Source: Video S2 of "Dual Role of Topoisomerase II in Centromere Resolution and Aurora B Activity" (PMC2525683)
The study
The authors deplete topoisomerase II (TOPO II), an enzyme that removes interlinks from DNA, from cultured Drosophila S2 cells by RNA interference, and follow chromosomes and centromeres through mitosis in living cells.

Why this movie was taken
It shows a TOPO II-depleted cell, 72 h after adding the double-stranded RNA; a separate movie shows an untreated control. The cells stably express RFP-H2B (red, histone, marks chromatin) and CID-GFP (green, marks centromeres). Left: merge of both channels. Right: CID-GFP alone in white. Coloured dots on the right were added by the authors with an ImageJ tracking plug-in; dots of the same colour mark the two CID-GFP spots of one centromere pair. Confocal stacks of ten optical sections covering 10 µm, one stack every 20 s. The printed clock is in seconds, with time 0 set at anaphase onset; the first frame has no clock and the last reads 640 sec. Pairs were labelled in every optical layer, so successive frames may be different layers as well as different times; this is not certain. No scale bar.

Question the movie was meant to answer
How do the two centromeres of each pair behave during mitosis when TOPO II is depleted?

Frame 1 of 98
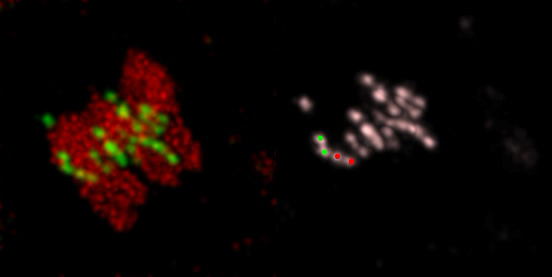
This is a dividing Drosophila S2 cell whose duplicated chromosomes, marked by RFP-H2B, each carry two sister centromeres marked by CID-GFP, the fly CENP-A. Normally each sister centromere builds a kinetochore that binds microtubules from one pole. Cohesin and residual DNA interlinks hold the sisters together against that pull, so tension builds across the pair and stabilises correct attachments. At anaphase, separase cuts cohesin, and TOPO II removes the remaining interlinks by passing one DNA duplex through another; in other systems, it also helps shape mitotic chromosomes and centromeric chromatin. Depleting it asks whether sister centromeres can still biorient, and whether they can part when anaphase begins.

The cell is in mitosis before anaphase: its chromatin is condensed in one broad, ragged mass with thick lobes projecting outward, and no separated sister sets are visible. CID lies mostly in the middle of this mass, many spots in doublets or short rows sharing a roughly common direction, which suggests spindle pulling, though the spindle is unlabelled. The two tracked pairs sit end to end at the chromatin edge, each with its sisters close together. One CID spot lies just beyond the main mass, probably on a chromosome not fully congressed. One frame cannot show whether any pair is bioriented or abnormally attached.

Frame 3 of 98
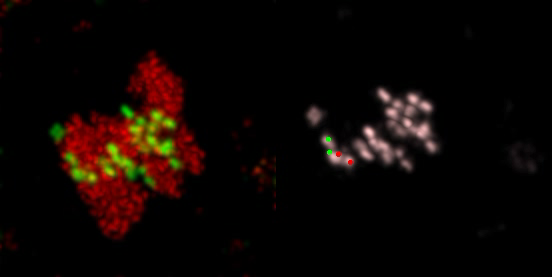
The cell is still held before anaphase, and sister cohesion is intact as far as these frames show. The H2B-marked chromatin keeps its single mass and projecting lobes, with only a slight shift as a whole, and no sister sets move apart.

In both tracked pairs the sister CID spots stay close. The pair nearer the chromatin edge, called the edge pair here, widens by almost a third and then closes to slightly less than it began; the second pair varies by only about a tenth. Pairs held together while microtubules push and pull would behave this way, although a change of optical layer could produce the same variation. The inner centromeres of the two pairs now lie almost side by side, so which spots are sisters depends on the authors' tracking rather than on proximity alone.

The long row of centromeres on the far side of the mass now looks like a looser cluster of spots, which could be small kinetochore movements or a different layer. The outlying CID spot remains at the chromatin edge, so its chromosome has not visibly congressed. None of this yet reveals a TOPO II defect.

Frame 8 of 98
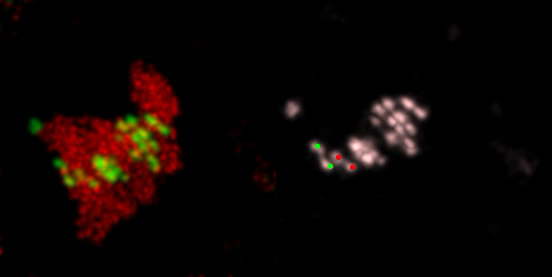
The cell remains before anaphase, but one tracked sister pair is now being stretched while its neighbour is not. In the pair nearer the chromatin edge, CID spacing nearly doubles, partly relaxes, then widens again. The other pair changes little. Opposing kinetochore pull that rises and falls would probably produce this, with cohesin and perhaps unresolved DNA links stretching between the sisters. Tilting out of the optical plane could mimic some of it.

The two pairs have also moved from end to end to nearly side by side, both lying along the slanting direction shared by many other doublets. That fits sisters aligning with the unlabelled spindle axis and favours biorientation, but does not prove it, since no microtubules are seen.

The outlying CID spot has moved farther from the tracked pairs, with H2B-marked chromatin tapering toward it. Its chromosome is therefore not congressing, perhaps because pull toward one pole dominates. No sister sets separate, and such stretching alone cannot be attributed to TOPO II loss.

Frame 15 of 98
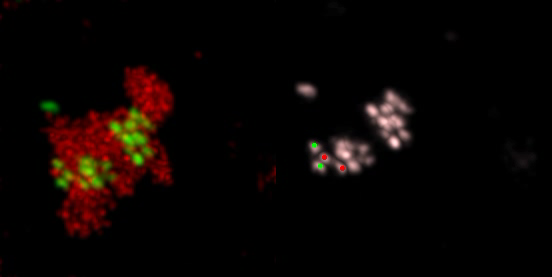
The cell is still before anaphase, and both tracked sister pairs now show the rise and fall of pull expected while cohesion holds. The pair nearer the chromatin edge shortens, then stretches to about its widest spacing so far and partly relaxes. The neighbouring pair first closes slightly, then lengthens until the two spacings are nearly equal, so the earlier contrast between them has faded. Changing kinetochore-microtubule pull against a springy inner centromere probably explains this, although optical layer or tilt could contribute.

The outer sister of the second pair has moved in between the sisters of the first, so the two chromosomes remain closely packed, perhaps entangled.

The outlying CID signal still sits beyond the main chromatin, at the end of a thin H2B-marked point, and has become elongated. It could be two unresolved sisters or one centromere deformed by pull; its chromosome still has not congressed. The chromatin lobes persist and no sister sets part, so nothing here yet tests DNA unlinking.

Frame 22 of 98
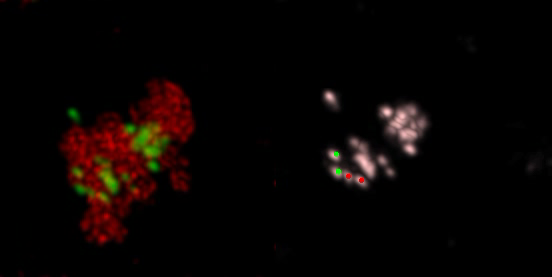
The cell is still before anaphase, and both tracked pairs now lose stretch. The second pair's CID spacing falls fairly steadily, by about 40%. The edge pair closes by about a quarter, then recovers only part of this and ends nearly a fifth shorter than it began. Such relaxation is easiest to explain if pull on one or both kinetochores weakens while cohesion holds, though tilt or a different layer could shorten the apparent distance.

The second pair has also slid out from between the first pair's sisters, so any entanglement there does not lock them together. The two pair axes now diverge by about 65 degrees, almost forming an L. This weakens my earlier argument that a shared direction favours biorientation; their attachments probably differ or are still being adjusted.

The outlying CID signal turns so its long axis points toward the main chromatin, lengthens, then shortens again. It probably stays under tension between the spindle and its own chromosome arms, but it has not congressed. No sister sets part.

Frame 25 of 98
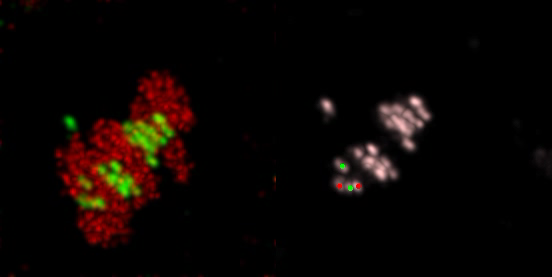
Both tracked sister pairs regain stretch while the cell stays before anaphase. CID spacing in the second pair recovers by roughly 50%, almost all of it at the first step, so its earlier relaxation was reversible, as expected if cohesion holds and kinetochore pull returns. The edge pair widens more steadily, by about a third. Tilt or a change of layer could contribute.

The two axes remain strongly divergent even as both pairs lengthen, so stretch does not require a shared direction; merotelic or other irregular attachments are possible but cannot be seen without microtubules. The edge pair's inner sister now lies between the second pair's sisters. Because these centromeres nearly overlap on the way, the pairing and the exact spacings depend on the authors' tracking.

The far centromere cluster resolves into more distinct, roughly parallel rows, perhaps through better alignment or a different layer. The outlying centromere remains uncongressed, and no sister sets part.

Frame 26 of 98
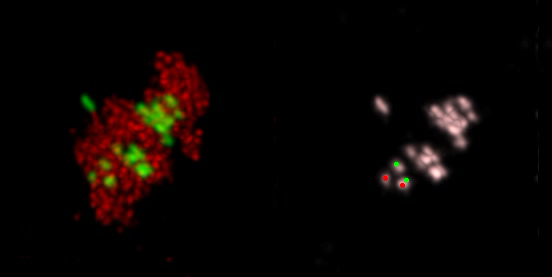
The cell is still before anaphase, and the tracked sister pairs are swinging on their attachments more than stretching. The second pair keeps its CID spacing but turns by roughly 20 degrees, while the edge pair loses about a fifth of its spacing and turns slightly the other way. Their axes therefore diverge only about half as much as before. Kinetochores re-adjusting their microtubule pull would probably do this, so the strong divergence was not a fixed orientation. It neither proves biorientation nor excludes merotely.

One sister from each pair now shares a single, barely resolved CID spot, so the edge pair's shortening is uncertain and could also be tilt or layer.

The outlying centromere remains elongated and uncongressed, with a thin H2B-marked strand toward the main mass, consistent with its chromosome arms trailing behind a poleward-pulled kinetochore. The chromatin appears displaced as a whole, but by different amounts in the merged and CID views, so this is a display offset and not chromosome movement; no sister sets part.

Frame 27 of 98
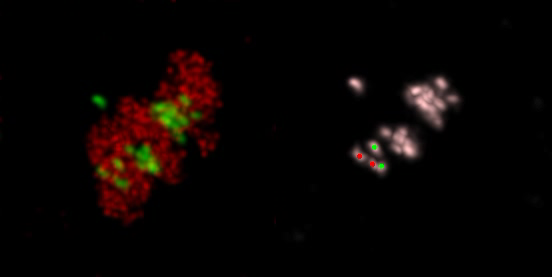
The cell is still before anaphase, and the two tracked sister pairs now respond differently to their attachments. The second pair closes by roughly a sixth, while the edge pair keeps its spacing or lengthens slightly after its recent shortening. The two sisters that shared one CID spot are now resolved, so both measurements are more secure, though tilt could still contribute. Pull on one or both of the second pair's kinetochores has probably weakened while cohesion holds. Both axes turn by about 10 degrees in the same direction, so their divergence persists; the neighbours may be swinging together on nearby microtubules. Since frame 22 the pairs have traded places: the second pair now lies on the outer side, and the edge pair keeps its name only from its starting position.

The outlying centromere becomes shorter and loses its visible H2B strand, leaving a dark gap to the chromatin. Its pull may have eased, or the connecting arm may have left the optical plane; it remains uncongressed.

The CID and merged views shift in opposite directions, so this overall displacement is a display offset, not chromosome movement. No sister set parts.

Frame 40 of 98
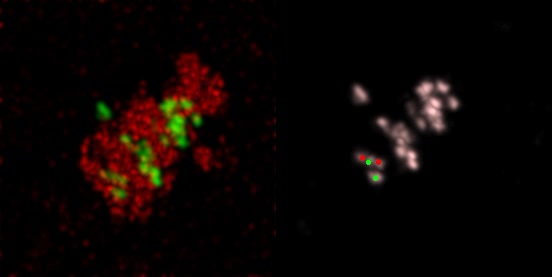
The cell is still before anaphase, with its kinetochores working against intact cohesion. The second pair's CID spacing widens by about a third, closes to about a quarter below its starting value, widens again to about 40% above it and ends near where it began. The edge pair lengthens by about a third, then shortens to slightly below its start. The edge pair is widest just when the second pair is narrowest, suggesting separately varying attachments, although layer changes could contribute. One edge-pair sister ends between the second pair's sisters, where their CID signals almost merge, making the last spacings less certain.

The neighbouring centromere cluster opens from a compact group into a longer slanting row, repeating the direction seen earlier in many doublets. Kinetochores are probably being drawn along the spindle, but individual sisters cannot be identified there. Opposite the outlying centromere, an H2B-marked projection thins and becomes an apparently separate patch without visible CID, probably a chromosome arm whose connection lies out of plane. The outlying centromere remains uncongressed, and no sister sets part.

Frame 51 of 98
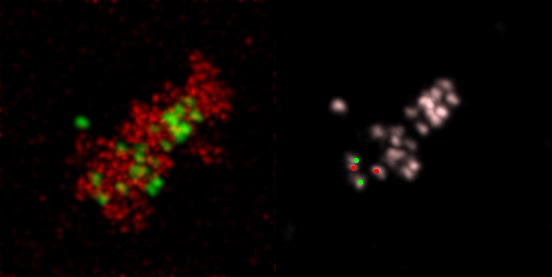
Both tracked sister pairs become stretched at once while the cell remains before anaphase. The edge pair's CID spacing rises by about a third early and then mostly holds. The second pair is less steady: it stretches, shrinks briefly to little more than half its starting spacing, and from frame 48 stays about 40% wider than it began. Separation held in both pairs suggests opposing kinetochore pull against intact cohesion, yet the two axes now diverge by about 70 degrees. They cannot both follow one straight spindle axis, so at least one attachment is probably oblique or abnormal, although curved fibres or crowding could also tilt it. The edge pair again lies nearer the chromatin edge, with one second-pair sister between its two.

The outlying centromere moves gradually farther from the mass and ends rounder. Net poleward pull on an uncongressed chromosome fits this. The H2B patch reconnects with the main chromatin by a thin strand, supporting an arm partly out of plane. The chromatin narrows into a slanting band, but no sister set parts.

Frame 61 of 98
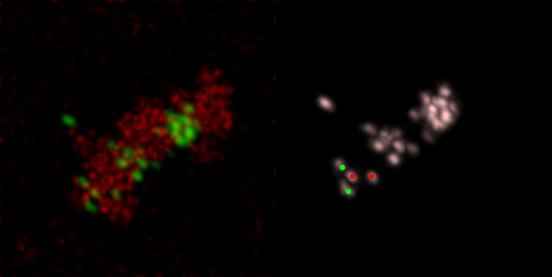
The cell remains before anaphase, and the two sister pairs stop behaving alike. The second pair's CID spacing falls by more than a third, rebounds abruptly to slightly beyond its starting value, then relaxes by over a quarter. The edge pair varies less and ends slightly longer. Such reversible recoil shows that the second pair's earlier stretch was not permanent. Cohesion probably acts as a spring under fluctuating kinetochore pull, although part of the jump may reflect a different optical layer.

The two axes are still strongly divergent. If the spindle runs across the chromatin band, as several neighbouring doublets suggest, both pairs are oblique to it, the second pair more so. Merotelic attachment or crowding could explain this; without labelled microtubules, neither can be chosen.

The outlying centromere drifts slightly farther from the mass and elongates again, pointing toward the chromatin, and H2B again tapers toward it. Poleward pull resisted by its own chromosome arms fits this. It remains uncongressed, and no sister sets part.

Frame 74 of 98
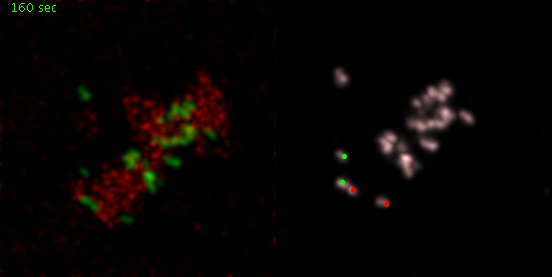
Anaphase begins, and the sister centromeres start to part while most of their chromatin stays behind. By the authors' clock onset falls early in this interval. CID spots first elongate across the chromatin band; by 160 s the middle cluster has split into two groups and the far cluster has opened into facing rows. This supports a spindle running across the band. Cohesin has probably been cut, yet the H2B mass still lies between the centromeres as one band. In the study's untreated control, H2B has already parted into two equal sets by 120 s, so uncut DNA interlinks tethering the arms are a likely cause here.

The tracked pairs differ. The second pair widens abruptly between 80 and 120 s to nearly twice its starting spacing and holds. The edge pair widens by about 40% at 60 to 80 s, then recoils by 120 s; both its sisters lie on the same side of the chromatin. Residual linkage, or merotelic or same-pole attachment, could explain this.

Around onset a thin H2B strand reaches toward the outlying centromere. By 80 s it is broken up, the centromere moves away from the tracked pairs, and at 160 s it is two-lobed beside a detached H2B patch.

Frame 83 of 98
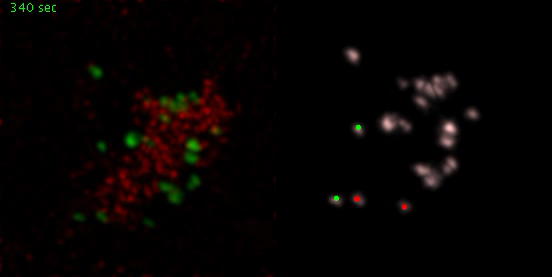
Anaphase pull is now separating most centromeres while the chromosome arms stay joined. The two middle CID groups more than double their separation, and the far cluster resolves into opposing groups. Many centromeres reach or pass the chromatin margins, yet H2B still forms one band between them 340 s after onset. That growing mismatch strengthens the case that uncut DNA interlinks hold the arms, with ordinary trailing less likely.

The edge pair parts after all, almost steadily, to nearly three times its spacing, so its earlier recoil was a delay, and lasting same-pole attachment is now unlikely. The second pair gains about a third by 240 s, then stalls and even closes a little before recovering. One sister from each pair stays at the end of the chromatin band, though these two neighbours separate visibly from 280 s. Both pairs part obliquely to the main groups, because these two sisters remain about midway between the parting groups while their partners advance toward opposite sides; merotelic attachment or tethered arms could hold them there.

The outlying centromere moves farther out and rounds up, probably still pulled poleward.

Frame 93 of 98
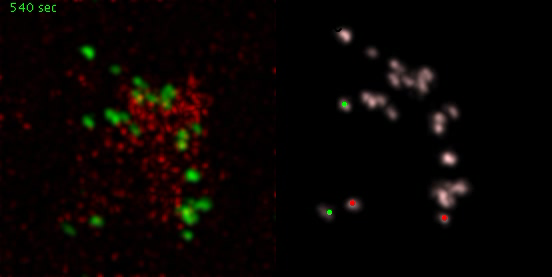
The centromeres keep travelling poleward near the tracked pairs, while the chromatin between them is drawn out instead of dividing into two sets. The group across the band from the middle cluster nearly doubles its distance from it. The far cluster's two halves, however, gain no distance, and H2B stays densest there; a weaker column of H2B still runs from that dense region to the departing group at 540 s. Unresolved DNA links probably hold the arms, most firmly at the far end, though some chromatin may have left the optical plane.

The second pair resumes parting and nearly doubles its spacing; one sister joins the departing group by about 500 s while the other barely moves. The edge pair keeps widening, by about half until 480 s, then plateaus, with its advancing sister near the opposite middle group. One sister from each pair thus lags at the equatorial end of the old chromatin band, about midway between the opposing groups, through merotelic attachment or tethered arms.

A faint CID spot leaves the upper cluster toward the outlying centromere, which shifts with its neighbours without clearly gaining distance from them.

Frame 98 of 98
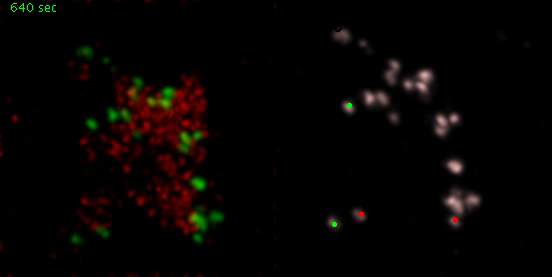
Late in anaphase, the centromeres have nearly stopped separating, yet the chromosome arms are still joined. The second pair's spacing stays constant to 640 s, and the edge pair gains only about a tenth. The middle groups also gain only about a tenth, and the far cluster's halves remain close together, beside the densest chromatin.

H2B runs continuously from that dense region to the group that moved across the band, with only scattered, weaker signal toward the two lagging sisters. No two daughter chromatin sets form, whereas the study's untreated control has two by 120 s.

Sister centromeres thus part after TOPO II depletion, but only one sister of each tracked pair travels with a main group, and the two do so toward opposite sides. Their partners stay about midway between the opposing groups, so each pair lies about 45 degrees off the main axis and the two pair axes are nearly perpendicular. Unresolved DNA links probably hold the arms; merotelic attachment could explain the lagging sisters, though unlabelled microtubules leave that unproven. The outlying centromere stays isolated, with a little H2B beside it.

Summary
Sister centromeres (CID) are pulled apart through kinetochores and held together by cohesin and residual DNA links. Separase cuts cohesin, and TOPO II removes the links. From time 0 (frame 66) to 640 s (frame 98), frames advance 20 s each, so they are successive times and layer changes matter less than I feared. If that rate holds throughout, the movie starts about 22 min before anaphase. During that wait, both tracked pairs stretched and recoiled reversibly and changed orientation, while one outlying centromere never congressed. After time 0, the middle CID cluster split across the chromatin by 160 s and its halves moved about five times farther apart by 640 s; the halves of the far cluster stopped parting after about 340 s. H2B never formed two clear sets and at 640 s still joined opposing groups, most densely at the far end, probably through unresolved links. In the study's untreated control, H2B is in two equal sets by 120 s. Anaphase bridges have also been reported in fixed TOPO II-depleted S2 cells (PMC4207652).

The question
The movie answers partly. After TOPO II depletion, both tracked centromere pairs do separate, but unequally and along nearly perpendicular axes. The second pair, which widens abruptly between 80 and 120 s and later stalls, grows about 2.6-fold between 160 and 640 s. The edge pair, which recoils first, grows about 4.6-fold (frames 74, 83, 93, 98). One sister of each pair travels with a main group, the two toward opposite sides; the other sister of each lags about midway between the groups, at the end of the old chromatin band. This half-segregation explains the perpendicular axes. Before anaphase the pairs respond to pull, yet their axes already diverge (frames 22, 51). Centromeres therefore part while the arms do not, and some sisters lag. The cause, whether merotely, a misshapen centromere or tethered arms, is not shown. Only two pairs in one cell are tracked, microtubules are unlabelled, and sister identity depends on tracking where spots overlap (frames 73 to 79).

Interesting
1. The cell enters anaphase although the outlying centromere never congressed (frames 1 to 74). Its kinetochores may be attached wrongly but well enough to silence the spindle checkpoint; merotelic attachments are not detected by it (PMC2719800). A thin H2B strand reaching toward this centromere breaks up around anaphase onset. In TOPO II-depleted fly oocytes, stretched chromatin protrusions carry centromeres at their tips, probably through spindle pull (PMC4207652). I am confident of the position, unsure of the cause. Imaging Mad2 or BubR1 with tubulin would test it.

2. The two lagging sisters sit about midway between the opposing centromere groups (frames 83 to 98). Lagging at the equator of a bipolar spindle, through merotely or tethered arms, explains this more simply than a third pole, and another TOPO II-depleted cell in the study, with labelled tubulin, has a bipolar spindle. That is a different cell, so a third pole is not excluded. Labelling centrosomes and microtubules would decide, and electron microscopy could confirm merotelic attachment.

3. Two non-sister centromeres, one from each tracked pair, are neighbours at the start (frame 1), at 160 s and, farther apart, at 640 s. The chromosomes may be entangled, or the centromeres may share attachments. The pairs rearrange repeatedly in between (frames 22 to 51), which argues against a tight, permanent link. I am unsure, because the tracking is ambiguous where spots overlap. Chromosome-specific tags would establish identity, and laser cutting of the chromatin between them would show whether they recoil.

